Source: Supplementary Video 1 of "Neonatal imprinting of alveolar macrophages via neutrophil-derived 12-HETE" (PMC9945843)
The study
The authors compare wild-type mice with mice lacking the Alox15 gene, looking at lung macrophages and at how the lungs respond to bacterial lipopolysaccharide (LPS) and to viruses.

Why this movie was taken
It is part of the LPS experiments. The lungs of living, anaesthetised, ventilated adult male mice, wild-type or Alox15-/-, were filmed by intravital confocal microscopy (25x water objective) after intravenous LPS (20 µg). Neutrophils are labelled with injected anti-Ly6G antibody (shown cyan; the opening card calls it green) and vascular endothelium with anti-CD31 (red). The opening card says 2 h of LPS. Recordings were 10 min per field, repeated over 2 h; frame interval, playback speed and scale are not given, and no clock is visible in the frames supplied. The movie has title text and at least two parts, probably one per genotype, but which is which must be read from the cards. The white arrow was added by the authors.

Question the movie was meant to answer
How are neutrophils distributed and how do they behave in the lung vessels after LPS, and does this differ between wild-type and Alox15-/- mice?

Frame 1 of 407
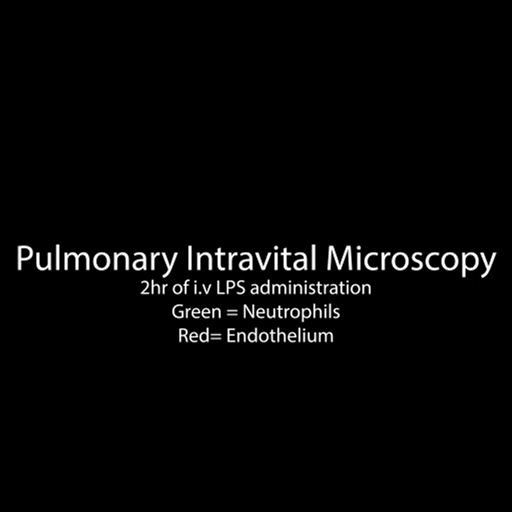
The system is the capillary bed of a living mouse lung, where a fine endothelial mesh wraps each alveolus and separates blood from air. Many lung capillaries are narrower than a neutrophil, so these cells must deform to get through; even in healthy lungs, other work shows that some linger as a "marginated" pool, crawling or pausing before moving on. Intravenous LPS disturbs this traffic. Known responses include TLR4 signalling in endothelium and leukocytes, stiffening of neutrophils as their actin reorganises, and stronger adhesion, which together trap neutrophils in the capillaries, sometimes in clusters, and can precede their exit into the tissue.

Alveolar macrophages sit on the air side and can tune this response through cytokines and lipid mediators. ALOX15 oxygenates polyunsaturated fatty acids to make such lipids, so its loss might change how many neutrophils are held, or how they move. Anti-Ly6G will report neutrophils and anti-CD31 the vessel walls; macrophages and the lipids themselves are unlabelled.

This frame shows only the opening card, which places the lungs at 2 h of LPS. By then neutrophil retention is probably well established, but no cells are visible yet and no genotype is named, so the lung's actual state remains to be seen.

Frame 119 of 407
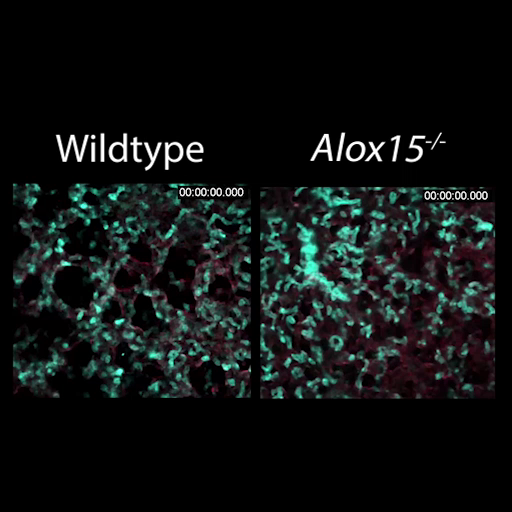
At the start of both recordings, the lungs already hold a dense neutrophil population, as expected if LPS has made these cells stiffer and more adhesive. In the wild-type lung, many Ly6G-labelled cells are packed into the walls between dark alveolar airspaces, where CD31 marks the capillary mesh. Both genotypes hold a mixture of compact and elongated or bent cells, in similar proportions, as expected for cells moulded by narrow capillaries or polarised for crawling. The clearer difference is in grouping: in the Alox15-/- lung some neutrophils pack into a continuous, branching strand, which suggests a cluster filling a larger vessel, perhaps obstructing it, though flow is not labelled.

Without ALOX15, altered lipid signals might favour neutrophil clustering, but one field per genotype cannot establish that, and in an inhaled-LPS model Alox15-/- mice instead held fewer intravascular neutrophils at 24 h [PMC3682261]. The knockout's less distinct airspaces could mean crowded or collapsed alveoli, or simply a different imaging depth. The genotypes run side by side, and both clocks read zero, so crawling, arrest and transit cannot yet be told apart.

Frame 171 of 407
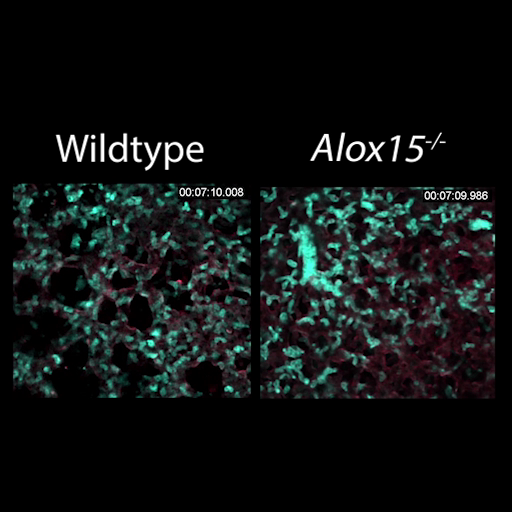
The lungs hold their neutrophils over these seven minutes, but the retained cells are not all fixed. In both genotypes, total crowding changes little while many Ly6G-labelled cells change shape or place between images ten seconds apart. That fits a population that adheres, crawls and releases, probably through integrin grip and actin-driven squeezing.

In the wild-type lung, neutrophils stay mainly in the alveolar walls. Faint cells now overlie one large airspace, but tissue shifting in depth could explain this as well as entry into air. In the knockout, the branching strand turns over. By about 5:00 its side arm has parted from the upright column, and the column's upper half then erodes to a thin thread by 6:30. Ten seconds later, at 6:40, neutrophils again fill it as a broad column. So quick a refilling probably means a batch of cells carried in by blood, which weakens my suggestion of obstruction: this may be a vessel rich in neutrophils that still carries flow at times. A sudden local depth change is less likely, because nearby cells barely move. An ALOX15 effect on motility remains unproven here.

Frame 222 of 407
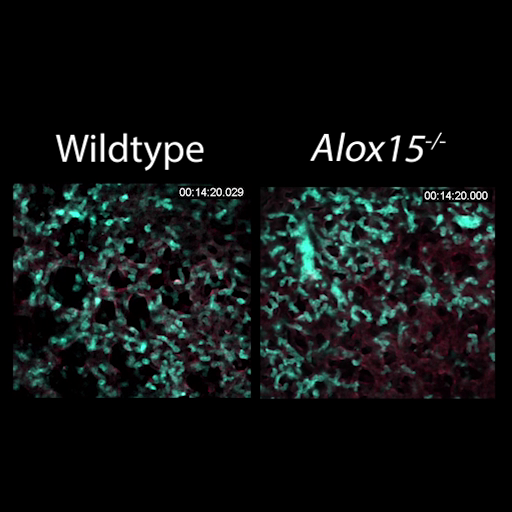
The lungs keep their neutrophil load, and a dense neutrophil group now forms briefly in the wild-type lung too. From about 9:00, bright Ly6G-labelled cells join end to end into a curved chain beside an airspace; it is complete by 9:30 and has broken into separate cells by about 10:40. Neutrophils probably queue in one vessel segment, then let go or move on. One bright cell also lodges beside a small airspace from about 9:00 and is gone by 12:00, consistent with a brief stop. The large airspace is clearer again by 14:20, weakening the case for neutrophil entry into air.

The knockout's strand reorganises but lasts. At 8:40 a gap nearly cuts its column in two, and cells close it within about 40 seconds. Around 9:30 to 10:50, the edge resolves into long, curved cells splayed from the core. By 12:00 the side arm has loosened into separate cells, and by 14:20 a narrower core remains. This suggests adhesive neutrophils crawling onto, off or around a lasting aggregate, with integrin grip and actin-driven elongation as likely machinery; a small depth shift could also expose different cells. A second knockout cluster is also larger and brighter by 14:20, perhaps by recruitment.

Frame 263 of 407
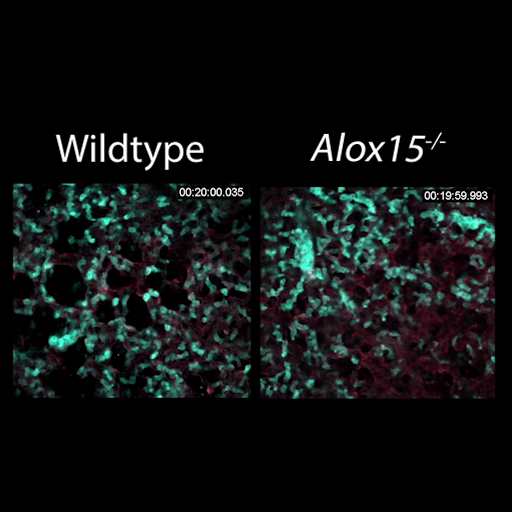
A dense neutrophil cluster lodges in the wild-type lung and, unlike the earlier chain, lasts to the end of the recording. Between 18:40 and 18:50, a bright Ly6G-labelled mass appears in the wall beside the dark airspaces, next to rounded cells already held there; by 20:00 it has nearly doubled in area and is curved, with rounded cells at its edge. Dense aggregates are therefore not a property of the knockout alone. Arrival within ten seconds suggests neutrophils lodging together from the blood against arrested cells, because crawling neighbours would need longer to converge. LTB4-driven swarming is a known way to recruit neighbours and could contribute to the later growth, but no such signal is visible here. Nearby airspaces keep their positions, which argues against a large tissue shift, though a local change in depth could still expose a hidden cluster.

In the knockout, the main aggregate persists while cells align in a chain below it. The second cluster lengthens from a compact patch into a band, strengthening the case for continued recruitment along a vessel. Aggregation therefore occurs in both genotypes, so any ALOX15 effect may lie in cluster size or persistence.

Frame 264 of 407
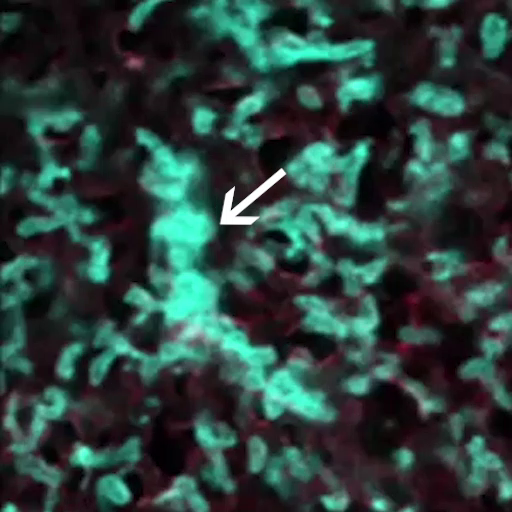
The movie has cut to a magnified view of the knockout's main neutrophil aggregate, back at clock 0:00, so the differences from the last frame are not twenty minutes of change run on. The column, its side arm and the surrounding elongated cells match the first image of the knockout recording cell for cell, with the strand as it was before it loosened.

Close up, the aggregate is lumpy: dense neutrophil masses joined by narrower necks, continuing into a slanting chain. This suggests groups of adhering cells along a vessel wider than a capillary, rather than one uniform plug. Nearby neutrophils are bent or forked in outline, as expected for cells squeezed into branching capillaries, though touching cells could look alike. Faint Ly6G haze beside the column could be out-of-focus or passing cells, so blockage remains unproven. A pale patch where Ly6G and CD31 overlap lies at the column's base. It may be endothelium under or beside the cells, but CD31 is also carried by platelets and by leukocytes [PMC5507171], so platelets bound to neutrophils, or the neutrophils themselves, could contribute.

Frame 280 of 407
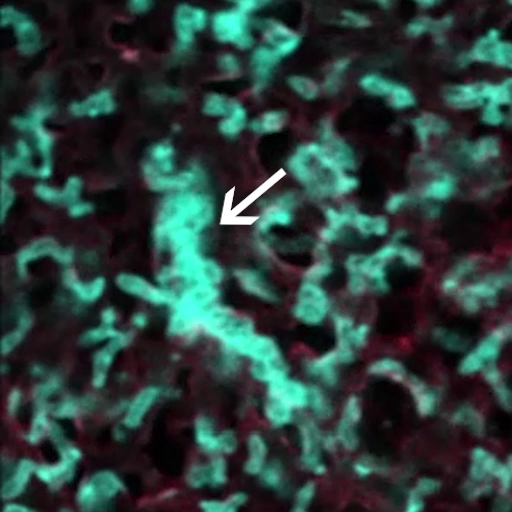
The neutrophil aggregate is behaving as a mobile mass of adhering cells, first filling in and then thinning without breaking up. The dense groups merge as the necks between them fill, giving a nearly solid column midway. It then narrows into a winding cord continuous with the slanting chain, while its upper tip splits into separate cells. So the lumps I described were a passing arrangement, not fixed groups. Cells probably slide over one another on integrin contacts, perhaps nudged by blood flow, and Ly6G haze beside the narrowed cord hints that it does not fill the whole vessel.

A rod-shaped neutrophil stays attached at the bend and extends outward, consistent with crawling in a side branch. Around the neighbouring airspace, one curved cell holds its place while others round up or leave. Surrounding airspaces and a CD31 landmark stay put, arguing against a large tissue shift. The pale overlap at the base largely fades, so it was probably not fixed endothelium alone; covering neutrophils, moving platelets or slight depth changes remain possible.

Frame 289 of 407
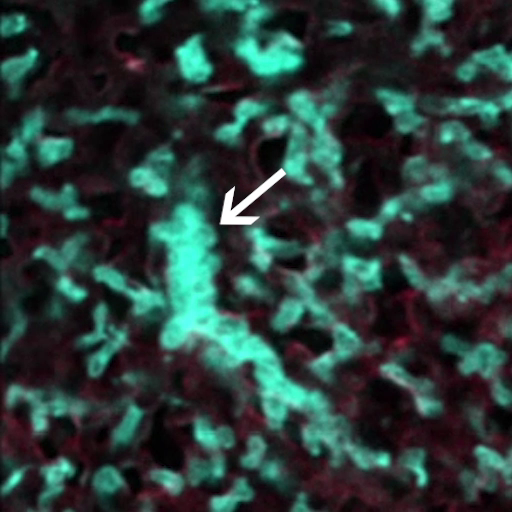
The aggregate is exchanging and redistributing neutrophils while its core stays anchored in the same stretch of vessel. The upper column first loosens into diffuse Ly6G signal and a separate cell at its tip, then the lower part fills into a broader, denser column ending below the old tip. Meanwhile the slanting chain gains a dimmer tail of cells beyond its far end. Cells may be sliding along the vessel or joining from blood, but these crowded bodies cannot be followed individually, and slight depth changes could add to the apparent filling.

The rod-shaped neutrophil at the bend draws away from the core and becomes part of a small outlying group, supporting crawling rather than permanent capture. Beside a small airspace, a ring-like neutrophil group opens into two strands and a rod-shaped cell appears above it, probably squeezing through branching capillaries. That airspace and the CD31 landmark stay fixed, so retention here looks dynamic: individual cells rearrange within minutes or less while the aggregate endures.

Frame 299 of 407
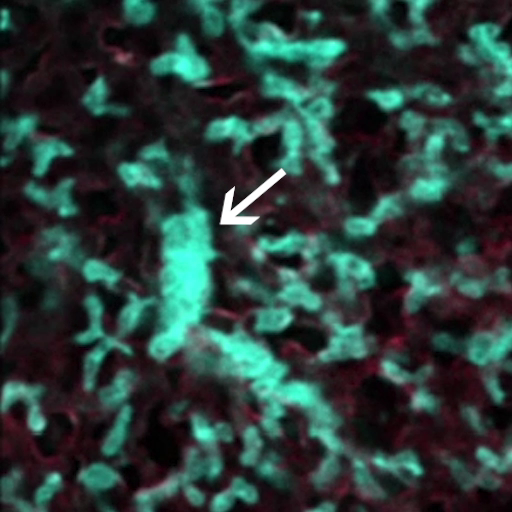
The aggregate now parts at its bend, as neutrophils there lose contact or slide away. The column first frays into two prongs at its upper end, then fills again into a compact, blunt mass with a rounded foot, while the gap opens between that foot and the slanting chain. The pale Ly6G/CD31 overlap is exposed again at the same site, so I underrated fixed endothelium: neutrophils probably covered a vessel wall or branch point there, though adherent platelets remain possible. Cohesion therefore seems local and reversible, with integrin bonds and perhaps flow setting where it gives way, but a small depth change could hide a remaining bridge.

The outlying group near the bend separates into individual cells, while a forked neighbour stays put. Beside the small airspace, the two strands persist as a clearer fork, and the cupped neutrophil mass above it stretches into a long bar, probably by crawling or squeezing along a vessel segment. The airspace itself holds its place.

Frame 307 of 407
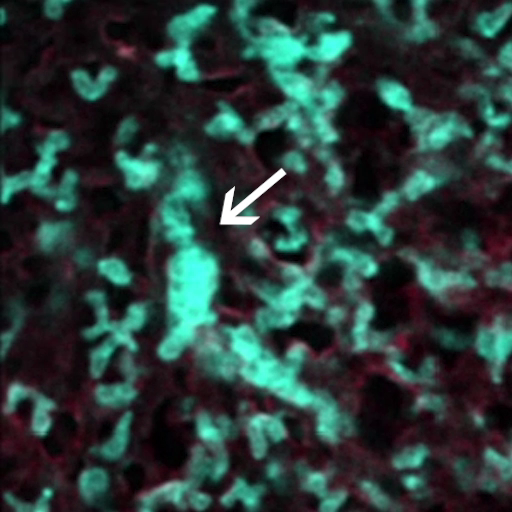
The aggregate is loosening at its ends while its core stays attached beside the bend. Its upper half first extends a narrow prong of neutrophils, then unravels into a winding strand with a separate cell near the tip, leaving a shorter dense block below. Adhesion is probably weaker at this end, so cells slide along the vessel wall or peel away, but new arrivals from above could look the same. The parting at the bend persists, with the pale Ly6G/CD31 overlap still between the two parts, and the slanting chain has largely lost its dim tail.

Beside the small airspace, the fork breaks up: a rounded cell pinches off the shorter strand, and the bar above splits into two masses, so that bar was probably several cells in line. Elsewhere one compact cell elongates and then folds into a V, as if straddling a capillary branch. Another curls over a neighbouring dark space; depth overlap prevents calling this entry into air.

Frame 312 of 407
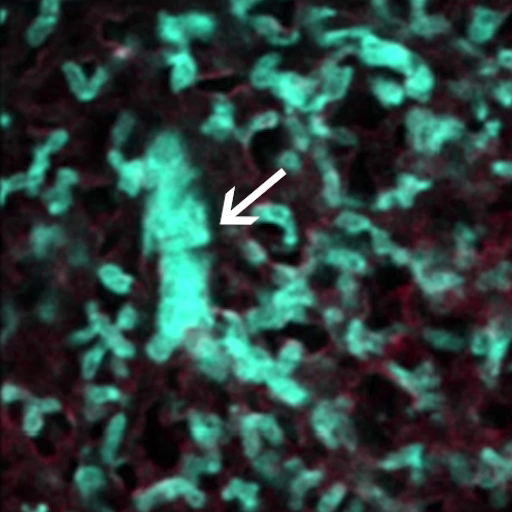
The aggregate first erodes, then refills far faster than neutrophils can plausibly crawl. Over half a minute the upper strand thins until only a narrow neck joins it to the dense block below. In one ten-second step, Ly6G-labelled cells then occupy a broad column above the block, several cell widths long, whereas neutrophils in the lung vessels of control mice crawl only about 10 µm per minute [PMC11615809], well under one cell length in that time. The V-shaped and cross-shaped neutrophils nearby barely change, arguing against a large focus shift. A batch of cells probably arrived by blood flow and lodged against adherent neighbours, or loose cells were swept back. The straight seam across the column may mean they moved during the scan. The earlier refilling was smaller and spread over several steps, so sliding remains possible there, but this vessel probably still carries flow at times, though flow itself is unlabelled.

In the same step, a bright arch of neutrophils appears beside another airspace, as if one pulse of blood delivered cells to both places. Elsewhere change is slower: the chain's tail separates, and a lobed neutrophil thins into a hook around its dark space, consistent with crawling or capillary squeezing.

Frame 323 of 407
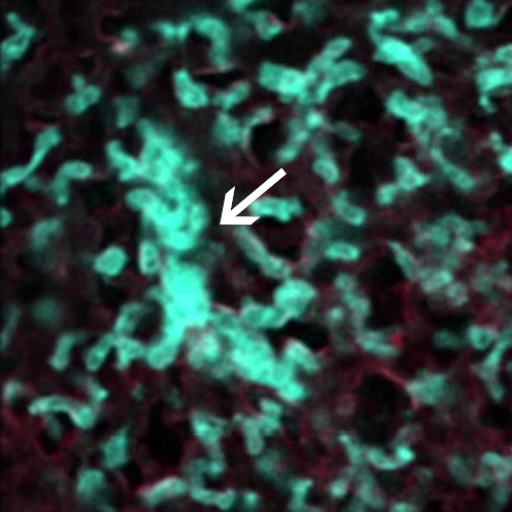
The newly arrived neutrophils stay in the vessel and settle slowly, so a sudden delivery is followed by gradual sorting. The seam across the column persists and widens into a notch, while the upper mass pulls into a rounded end joined to the lower block by a narrow neck. That seam was therefore probably a real boundary between arrivals and residents, rather than the scan artefact I suggested. The upper mass then resolves into curled, elongated cells, with one lying beside the neck. This fits integrin-held cells polarising and crawling, though flow could also reshape them.

Below, the slanting chain thickens and again meets the column's foot, by recruitment or sliding. The cross-shaped group rearranges into an arc around a dark space, so it was probably several cells. The bright arch also breaks up within a few frames, leaving one spindle-shaped neutrophil, while a neighbouring group extends a thin tail, probably along a capillary. Retention by the aggregate thus seems longer-lasting than that of this arch.

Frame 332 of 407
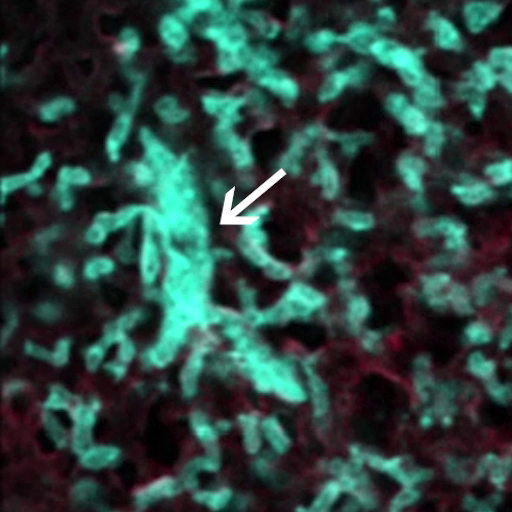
The aggregate goes through another cycle of loosening and refilling, so the gradual settling I described was only a pause. The upper mass first thins until a dark gap nearly separates it from the lower block; then, within a few frames, neutrophils bridge the gap and form one continuous column. Its straight side probably follows the vessel wall, with cells packed against it by flow or adhesion. A second dense group appears near another airspace over the same few frames, favouring fresh delivery from blood, though local depth changes could contribute.

Meanwhile, the curled cell beside the column uncoils into a long arch whose outer end reaches steadily farther away. This looks like neutrophils crawling or being drawn into a side branch; its length suggests possibly two cells in line. A spindle-shaped neighbour stays beneath it. The slanting chain again separates from the column's foot, and a slender cell parts from its far end, so the core endures while its connections turn over.

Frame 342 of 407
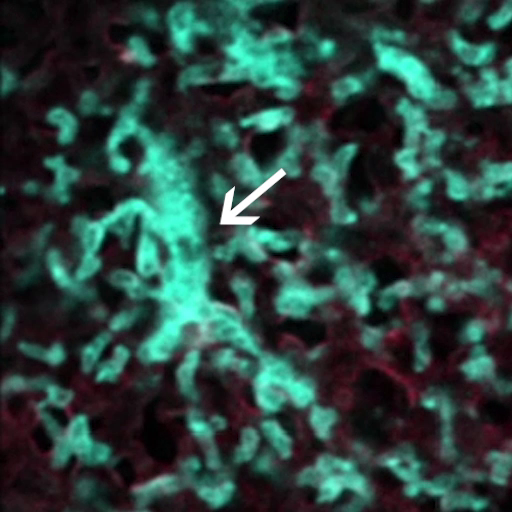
The aggregate now holds its column without another abrupt refill, while neutrophils at its margins keep remodelling, so retention outlasts the positions of individual cells. The notch left by the last gap shrinks but does not vanish. Within the column the Ly6G signal stays grainy, although nearby arrested cells show clear surface rims. Either the cells are stacked in depth or some move faster than the scan can resolve, which again leaves room for flow.

At the upper tip, a rod-shaped neutrophil bends into contact with the column and a small neighbouring cell, briefly nearly closing a loop around a dark space. Its lower end then pulls free, leaving a hook. This fits crawling through capillaries around a tissue gap. The arch's outer end extends farther along its side branch, while its root stays attached. The slanting chain thins near the bend and its end becomes lumpier. Beside the small airspace, a neutrophil mass flattens into a bar and separates from the strand below.

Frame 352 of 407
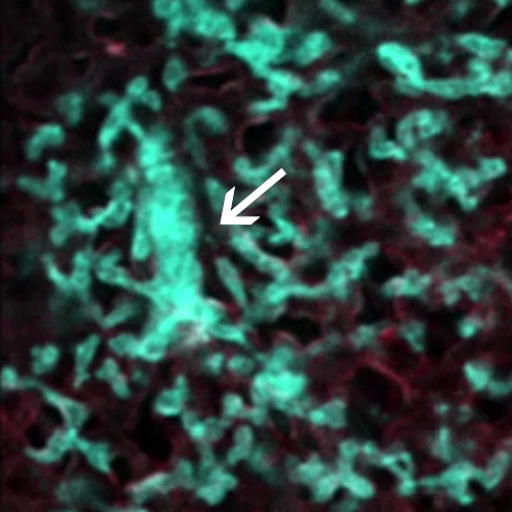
The aggregate keeps its core while shedding side attachments. The notch fills in gradually and the upper column tapers, leaving only a thin strand to the forked neutrophils at its tip. Inside the column the cells remain too crowded to separate, while neighbouring neutrophils keep smooth rims, so whether they are stacked and arrested or still slipping past one another stays open.

The arch's root thins and then parts from the column, while the spindle-shaped cell beneath stays against the column's flank, confirming that the arch was a separate cell or cells. The slanting chain also breaks near the bend, leaving a compact clump beyond and the pale overlap exposed again.

Beside the small airspace, the neutrophil bar slides along the rim, dwindles and leaves, uncovering a CD31-marked edge. Its movement along the wall favours departure by the capillary; exit in depth remains possible, because a gap opened by one crossing cell would be too small to see here.

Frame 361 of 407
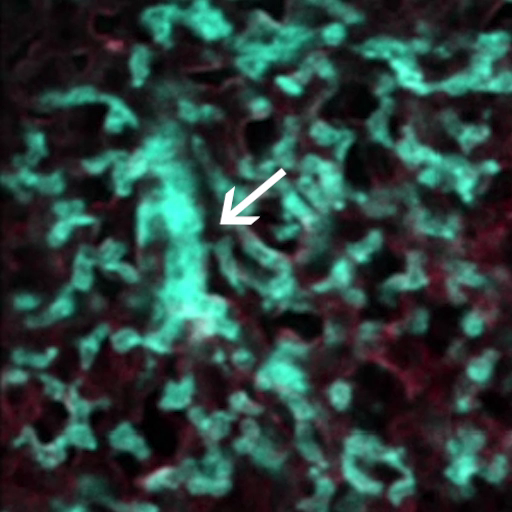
The aggregate keeps its anchorage at the base while its flank and tip keep turning over, this time gradually and without a sudden delivery. The side arm of neutrophils touching the lower column thins and lets go, leaving separate cells beside it and a narrower, straighter lower column. Above it, the spindle-shaped neutrophil stays on the flank as a rod while a dark gap opens between its lower end and the core. It is probably a resident gripping the vessel wall as looser neighbours slide away, though it could lie in an adjoining capillary.

The former arch cell draws out a thin thread toward neutrophils beside the upper column, and the thread breaks before the end of the interval. This looks like a crawling cell stretched between two holds, or its trailing tail letting go.

The forked cells at the tip lose their strand to the column and become a long arched arm directed away from it, consistent with crawling into a side branch. The pale Ly6G/CD31 overlap persists at the base, again favouring a fixed vessel branch point. Farther away, neutrophils join around a dark space in a ring, as if following the capillaries around an alveolus; the signal does not show entry into air.

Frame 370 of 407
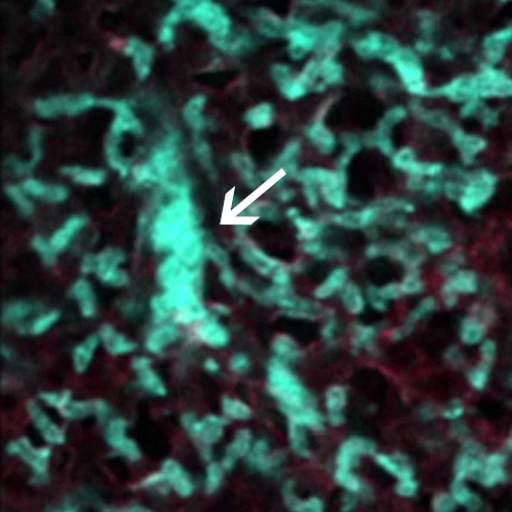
The aggregate keeps its anchored core, but loses another cell from its flank. The rod-shaped neutrophil shortens, merges with the column's side and is no longer distinct by the middle of the interval, so it was not the firmly gripping resident I suggested. The column then becomes a denser, lumpy block, while its upper end fades to diffuse Ly6G signal. Cells may be sliding down into the block, or the upper ones leaving or moving out of focus. The pale overlap stays at its base.

Beside the upper column, the arched arm's root curls around a small dark space, and below the bend the compact clump lengthens into a slanting rod, both consistent with cells moulding to vessel segments.

Across the neighbouring alveoli, a neutrophil between two airspaces stretches into a hook and thin bridge, while others line up in a strand beneath. These airspaces also become clearer and a new dark one appears, so slow depth drift or changed inflation probably contributes.

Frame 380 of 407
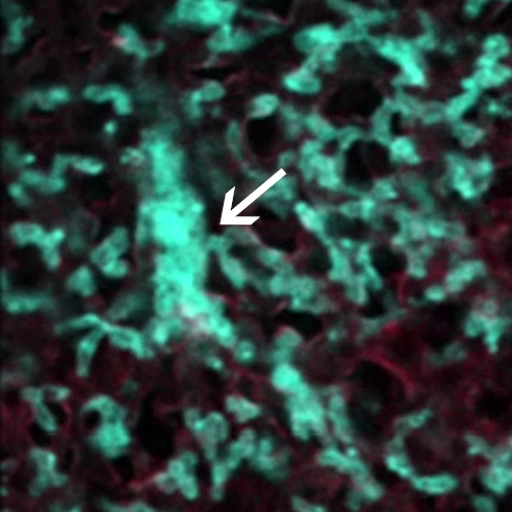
The aggregate holds its core while its ends are remade, again without an abrupt delivery. Its upper part firms up from diffuse Ly6G signal into a narrow neck above a broader block, so the cells there were not simply leaving, as I had allowed. At the foot, small neutrophils line up toward the compact clump, nearly restoring the chain across the bend; crawling or flow could do this. The arched arm loses its root beside the column and splits into separate cells, so it was several neutrophils in line.

Among the alveoli, one neutrophil condenses into a rod, holds its place, then draws out a thin tail toward cells below, consistent with squeezing into a capillary. Beside a round airspace, a hooked cell quickly becomes compact and stays there, while neutrophils complete an arch over that airspace. The thin bridge beyond it breaks. These airspaces stay fixed, so most of this is probably cell movement, although dimming of the airspace nearest the aggregate may reflect slight depth drift.

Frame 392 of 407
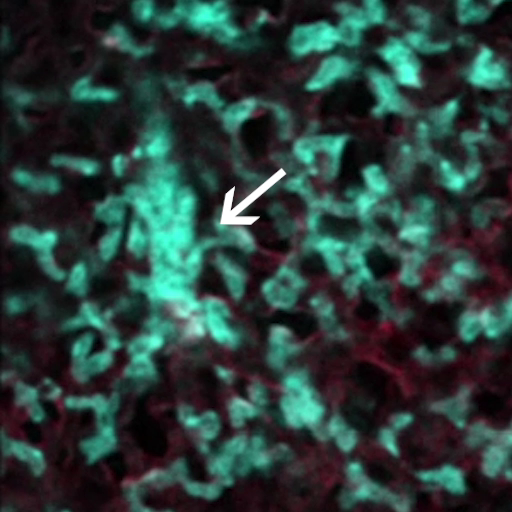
The aggregate keeps its foothold but is loosening at its base, as neutrophils there separate or move off. The pale Ly6G/CD31 overlap stays put and is increasingly uncovered, leaving a curved cell distinct on its far side. The small cells that had nearly bridged the bend are gone, and the compact clump beyond it first stretches, then shortens and loses its tail. On the opposite side, the forked cells at the foot break into a ring-like group and separate cells, so they were probably several neutrophils.

Beside the round airspace, the arch opens gradually and its remaining part joins the neighbouring mass, which ends as an angular band along the rim, probably moulded to wall capillaries. The compact cell opposite dims and disappears, so its arrest was only a pause; a bright cell then appears lower on the rim, perhaps the same one relocated, or a new arrival. The nearby airspaces largely hold position, favouring movement within the wall, though slight depth drift could explain the dimming.

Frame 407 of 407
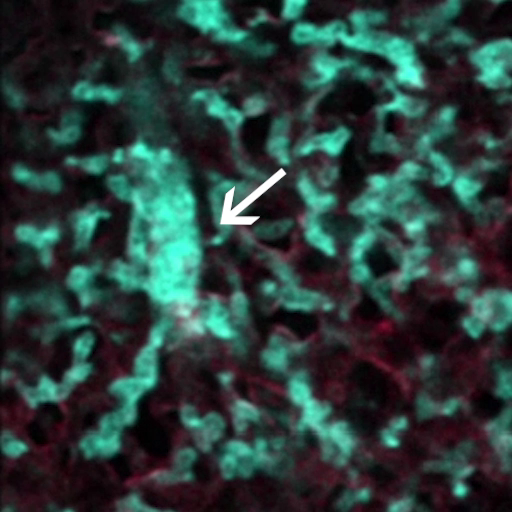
The aggregate ends the movie still anchored, rearranging at its top and gaining new neutrophil strands around it. Its upper end first splits into a thin side strand and a taller block. Over about half a minute neutrophils close the gap into a broad, blunt column, but the space they cover hardly grows, so this is probably cells shifting together rather than a fresh delivery. A small dark gap inside the lower column holds its place for several frames, so the cells around it were probably arrested while the upper end changed.

The thin bridge to the neighbouring cell stretches, then loses its hold on the column. Its freed end rounds into a bright Ly6G bead that draws away from the column but stays joined to the neighbour by a strand, as expected for a trailing tail letting go. Below the foot, separate neutrophils line up into a continuous cord, while beyond the bend the compact clump narrows into a slanting strand, both as if following vessel branches. The pale overlap stays fixed.

Retention therefore outlasts its individual contacts, but one magnified knockout field, with no wild-type counterpart, cannot show that losing ALOX15 causes this.

